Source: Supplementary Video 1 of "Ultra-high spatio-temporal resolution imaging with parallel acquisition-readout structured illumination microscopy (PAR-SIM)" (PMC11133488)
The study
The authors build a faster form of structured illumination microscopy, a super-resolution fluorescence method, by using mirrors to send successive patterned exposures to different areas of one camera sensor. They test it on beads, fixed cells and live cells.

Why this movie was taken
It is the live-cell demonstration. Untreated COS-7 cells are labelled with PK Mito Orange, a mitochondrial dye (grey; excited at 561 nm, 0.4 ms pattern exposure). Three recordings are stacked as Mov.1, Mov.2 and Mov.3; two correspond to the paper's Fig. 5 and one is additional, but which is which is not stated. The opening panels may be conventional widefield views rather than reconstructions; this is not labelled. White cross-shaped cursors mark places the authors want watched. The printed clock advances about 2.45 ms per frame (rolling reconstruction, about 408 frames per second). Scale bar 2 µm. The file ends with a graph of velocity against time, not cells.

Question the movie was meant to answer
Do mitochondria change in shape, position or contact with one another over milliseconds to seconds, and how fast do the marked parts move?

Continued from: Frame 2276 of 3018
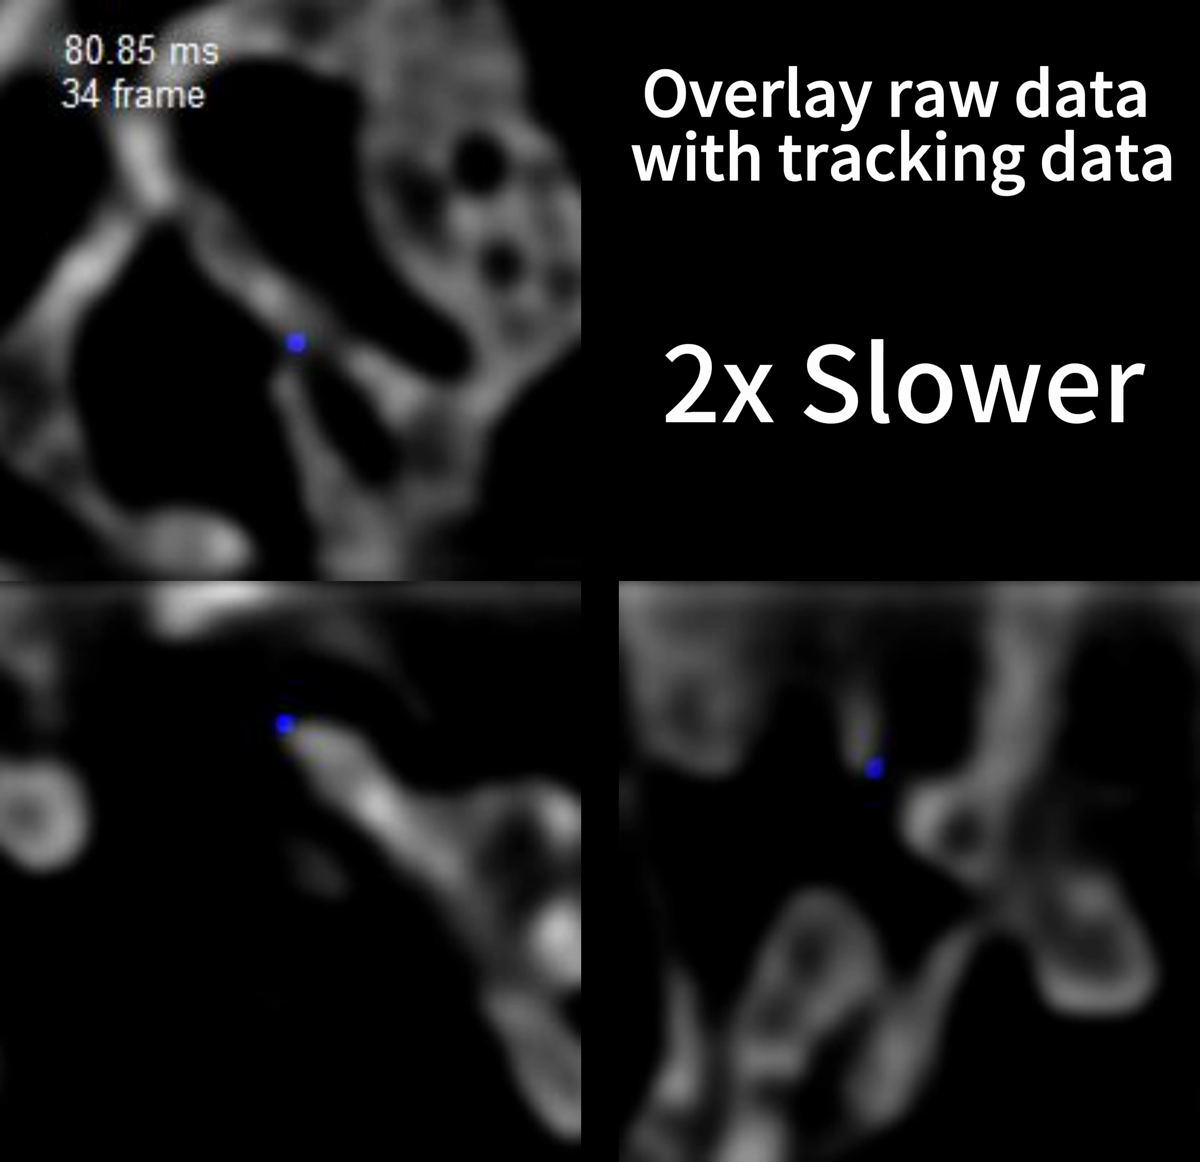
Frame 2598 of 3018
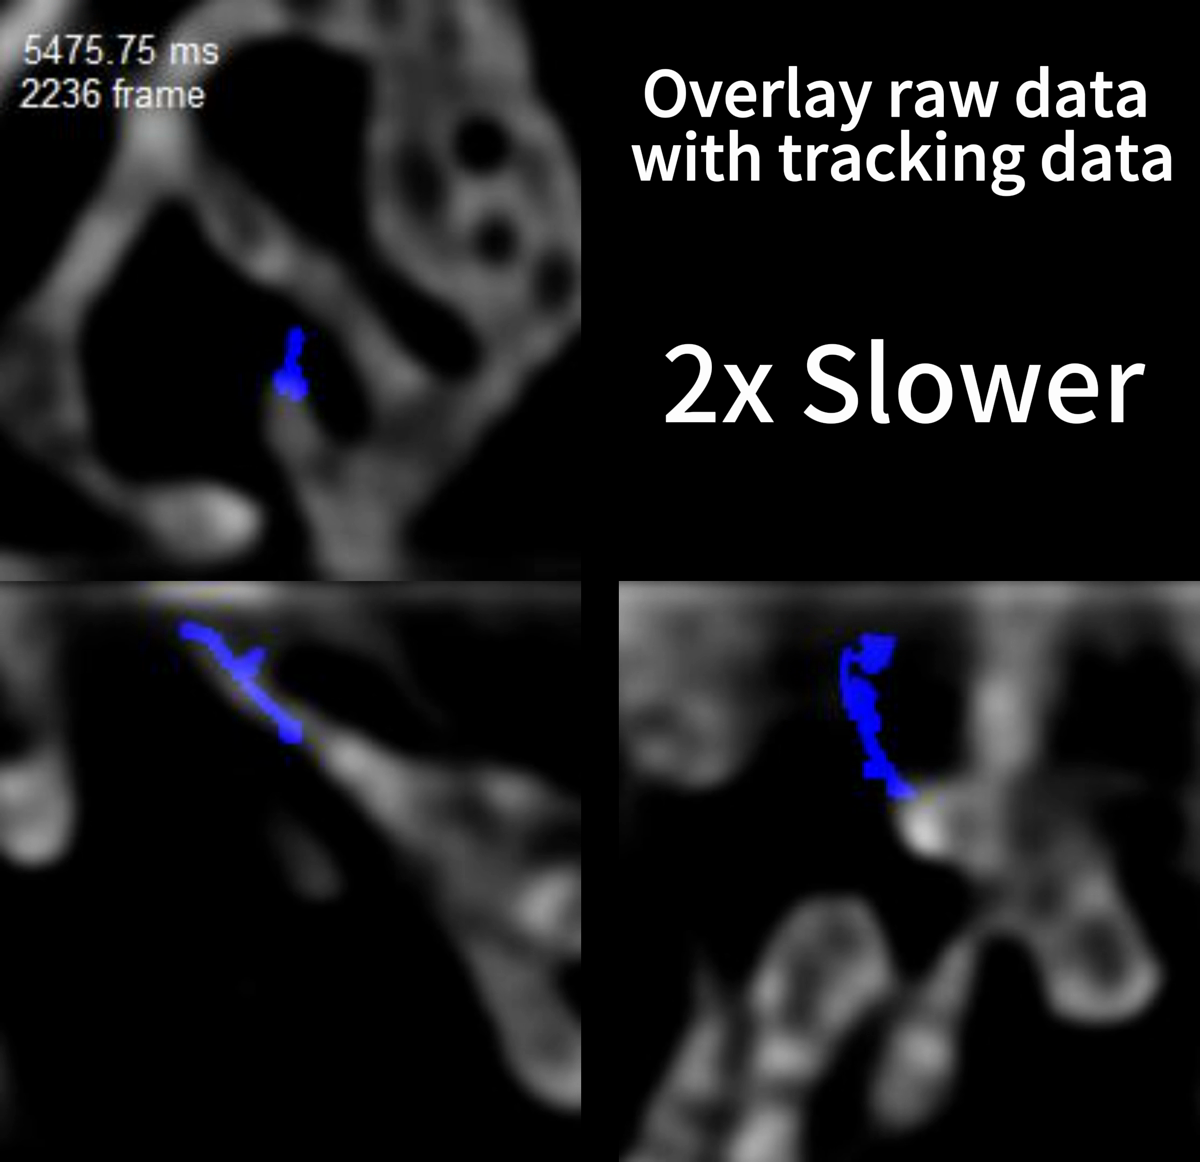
These mitochondria move their free ends independently: one extends, one withdraws, and one reaches out before recoiling, which argues against bulk flow. The dim finger lengthens toward the bright stub, about 0.3 µm in 1.4 s, and from about 1.4 to 1.6 s faint inner-membrane signal spans the gap. Then it snaps back about 0.6 µm within roughly 0.4 s, ending as a rounded remnant by 1.9 s that later fades. A brief contact that failed, leaving membrane tension to recoil the finger, fits best; brief fusion is possible, but the dye cannot show lipid or matrix mixing. The later fade may be retraction or loss of focus.

At the three-way meeting point, the other finger stays against the diagonal tubule until about 1.3 s, lets go by 1.7 s and is short and blunt by 2.5 s, as if another contact had released. Meanwhile the diagonal tubule and short arm look more continuous by 5.5 s; fusion is possible, but overlap or focus could also fill the gap.

The bright, tapering mitochondrion holds its tip until about 2.8 s, then draws it out by 3.7 s and farther by 4.6 s. Its blunt end thins into a dim extension, so a motor or moving ER probably pulls near the tip, stretching inner membrane from the body.

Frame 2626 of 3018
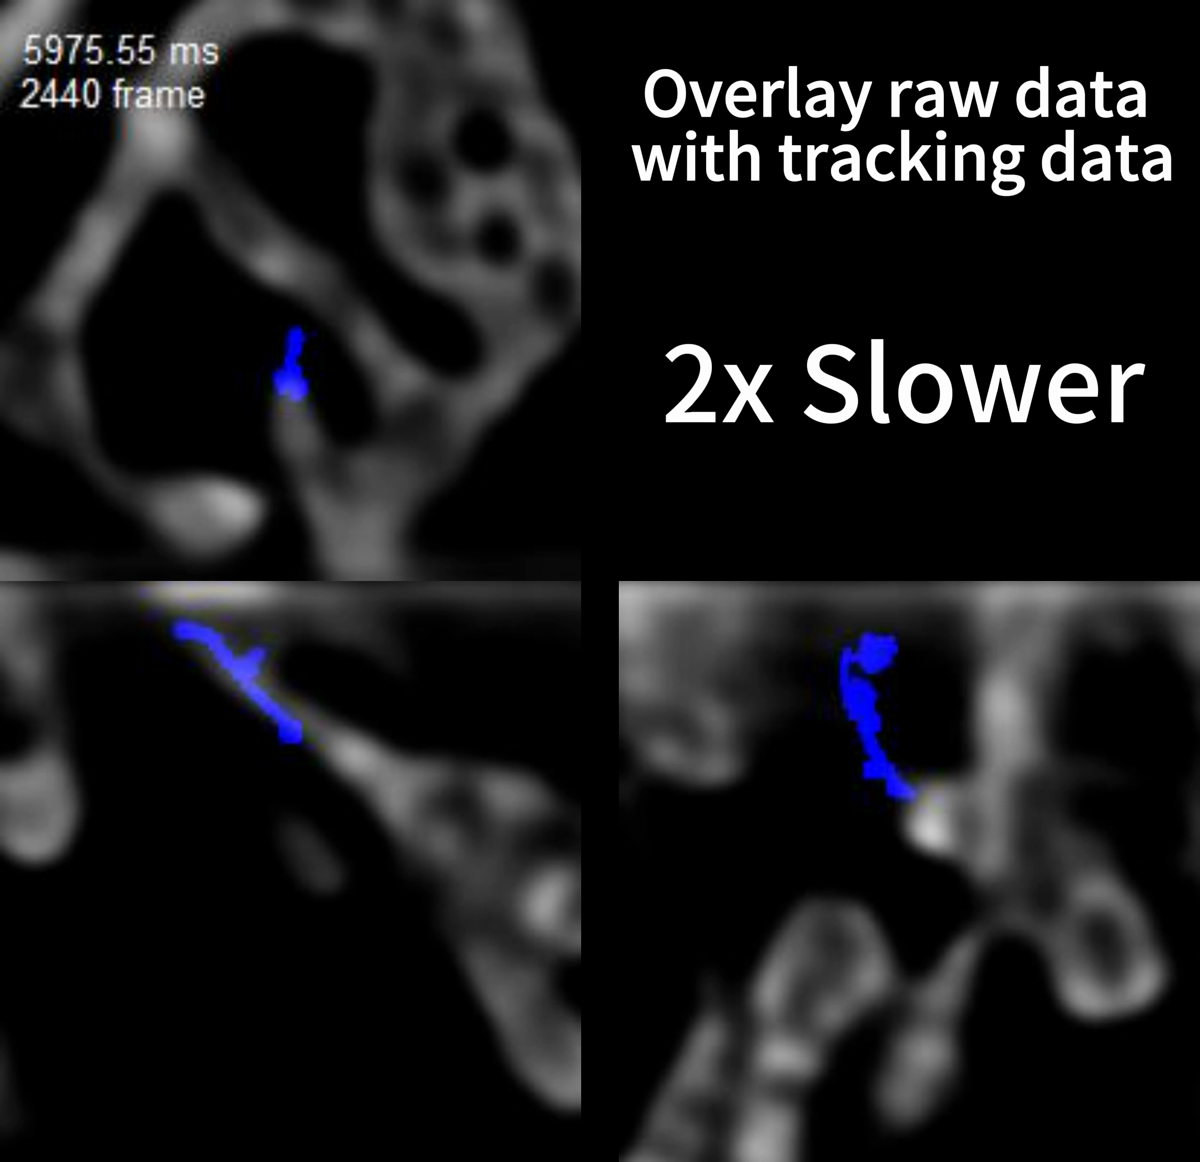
The mitochondria have largely settled at their marked sites. The finger at the three-way meeting point stays short between 5.48 and 5.98 s, with no sign of reaching for the diagonal tubule again, so its withdrawal looks lasting. The diagonal tubule and arm remain joined by dye throughout. That makes a chance overlap in a single frame less likely, but does not prove the membranes have fused.

The tapering mitochondrion keeps its thin extension and adds little length, while the shoulder behind it slims slightly. Inner membrane may be redistributing under sustained tension from a motor or ER contact, though a small focus change would look similar. Beside the third mark, the bright stub narrows and a dim seam sets it off from the upright tubule; this could be local reshaping or two overlapping organelles coming into clearer view, and is not evidence of division. The trail's far end still shifts over cytoplasm with almost no dye, so it is tracker jitter rather than a moving tip.

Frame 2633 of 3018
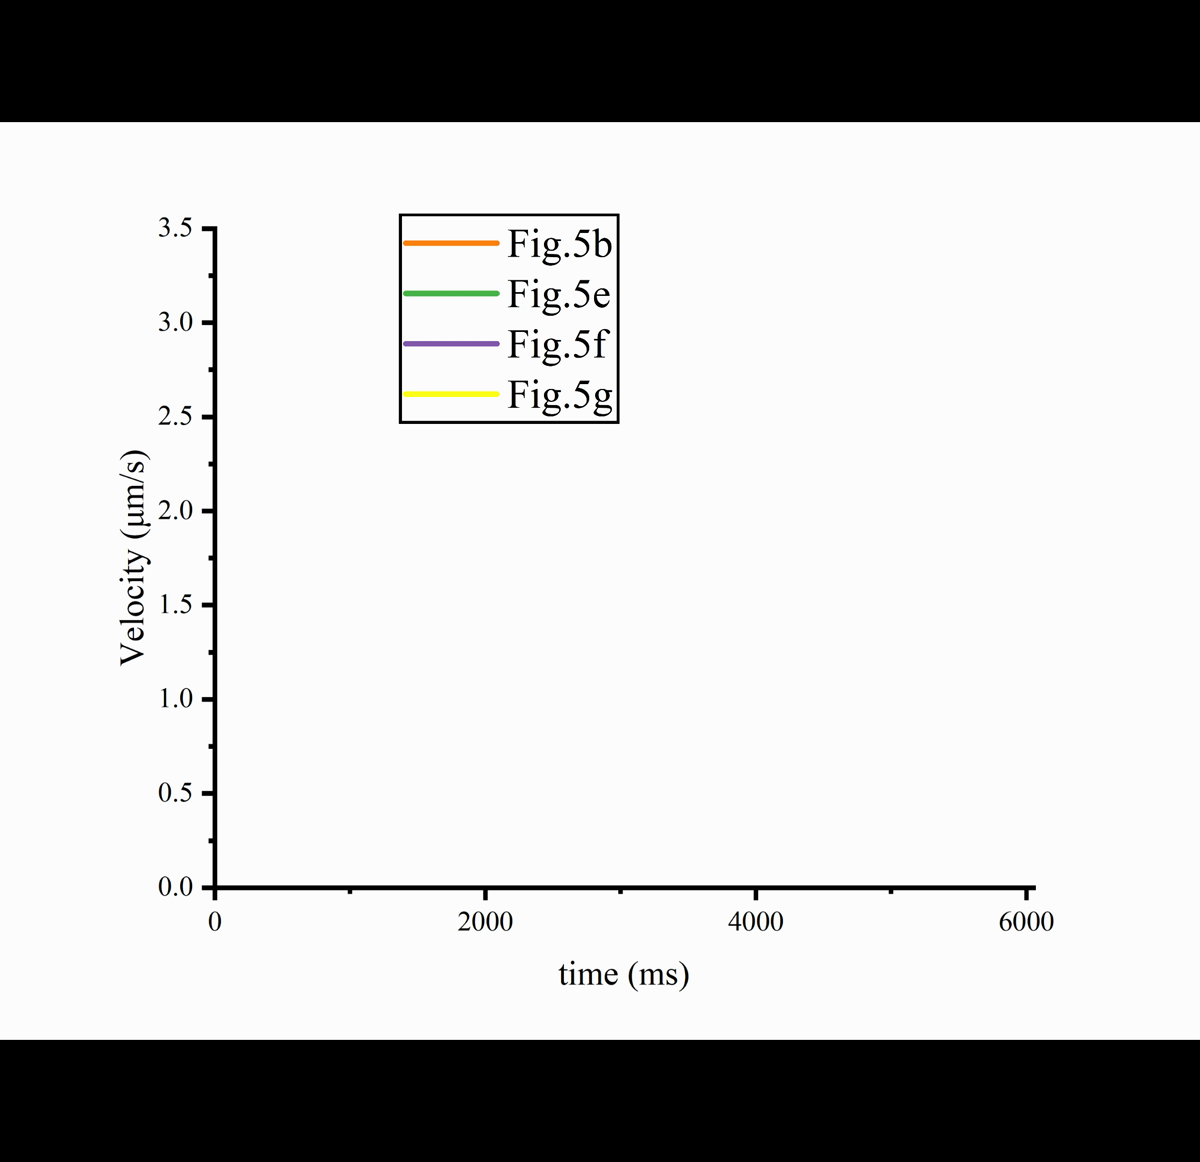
The mitochondria are out of view and the graph carries no curves yet, so nothing new can be said about how they moved. Its four entries probably stand for the four tracked parts: the Mov.1 outgrowing tip and the three later sites, where one end extended and two withdrew.

The axes shape what the curves can reveal. Velocity starts at zero, so if these are unsigned speeds, a tip being pulled out and one recoiling would look alike, and direction must come from the images. The scale reaches 3.5 µm/s, about ten times my 0.3 µm/s estimate for sustained outgrowth. In other cells, kinesin and dynein typically move cargo at roughly 0.5 to 2 µm/s, so brief motor bursts or tension release could give higher values. Tracker jitter could too, especially where the third trail wandered over nearly empty cytoplasm.

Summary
Mitochondria in these COS-7 cells form rods, branching tubules and curled forms whose inner membrane, reported by PK Mito Orange, folds into cristae that carry the ATP-making machinery. Over about six seconds most mitochondrial bodies stayed nearly in place while individual ends moved, so forces probably acted locally, through motors on microtubules or moving ER contacts, neither labelled.

In Mov.1 a short tapered point drew back slightly by 0.67 s, waited, began extending on a new line from about 2.3 s, and became a thin, continuous tubule by 4.5 to 5.3 s, advancing unevenly. Other work in COS-7 cells shows KIF5B drawing out such tubules (PMC7478960). In Mov.2 a curled mitochondrion was drawn to a point from about 2.2 to 3.8 s, then rounded again. Beside the central crossing, which kept its four arms, a finger let go of a tubule at about 1.3 to 1.7 s. A dim finger reached a bright neighbour at about 1.4 to 1.6 s, then recoiled by 1.9 s. A tapering end extended after 2.8 s. In Mov.3 a chain's end segment parted from its neighbour between about 2.2 and 2.6 s and stayed apart, possibly by division.

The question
Largely yes. Shape and position change over seconds: the Mov.1 outgrowth (frames 1660 to 2269) and the independent reaching, recoil and extension in Mov.2 (frames 2276 to 2598) show it. Contacts change within a few tenths of a second, at two fingers in Mov.2 and at the Mov.3 chain, but an inner-membrane dye cannot separate fusion, division, overlap and touching. Over tens of milliseconds no movement of the tracked Mov.1 tip exceeded mask flicker (frames 1072 to 1081 and 1667 to 1681).

The Mov.1 tip averaged about 0.3 µm/s by the cursor after 1.5 s, and about 0.5 µm/s in the enlargement between 3.2 and 5.4 s. The closing graphs give higher values: the four velocity curves end near 1.2, 1.7, 1.7 and 2.7 µm/s, with distances of about 7 to 16 µm by 6 s. Final distance divided by time reproduces the final velocity, so the curves appear to be running averages of total path length. Their early peaks up to 3.5 µm/s come from very short averages. A path of about 10 µm for a tip whose net shift was under 2 µm (Fig. 5b, probably the Mov.1 outgrowth, since both end at 5.7 s) means small back-and-forth steps and tracker jitter dominate, so these are not outgrowth speeds.

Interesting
First, the Mov.1 tip retreated, paused for more than a second, then grew out along a different line. One attachment may have slackened before another took over. I am fairly confident of the path, but not of its cause. Imaging microtubules and ER together, with and without brief nocodazole or kinesin-1 inhibition, would test it.

Second, the dim Mov.2 finger touched its neighbour for about 0.2 s, then recoiled about 0.6 µm within roughly 0.4 s. This suggests a contact that did not hold, with membrane tension pulling the finger back. Confidence is good for the touch and recoil, low for any fusion. A photoactivatable matrix marker in one mitochondrion, with an outer-membrane label, would show whether contents or membranes mixed.

Third, the Mov.2 curl recovered within about a second of being pulled out. This suggests an elastic membrane or a tether letting go. Confidence is moderate, since the curl could have tilted through focus. Pulling mitochondria with optical tweezers and timing the recoil, plus volumetric imaging, would help.

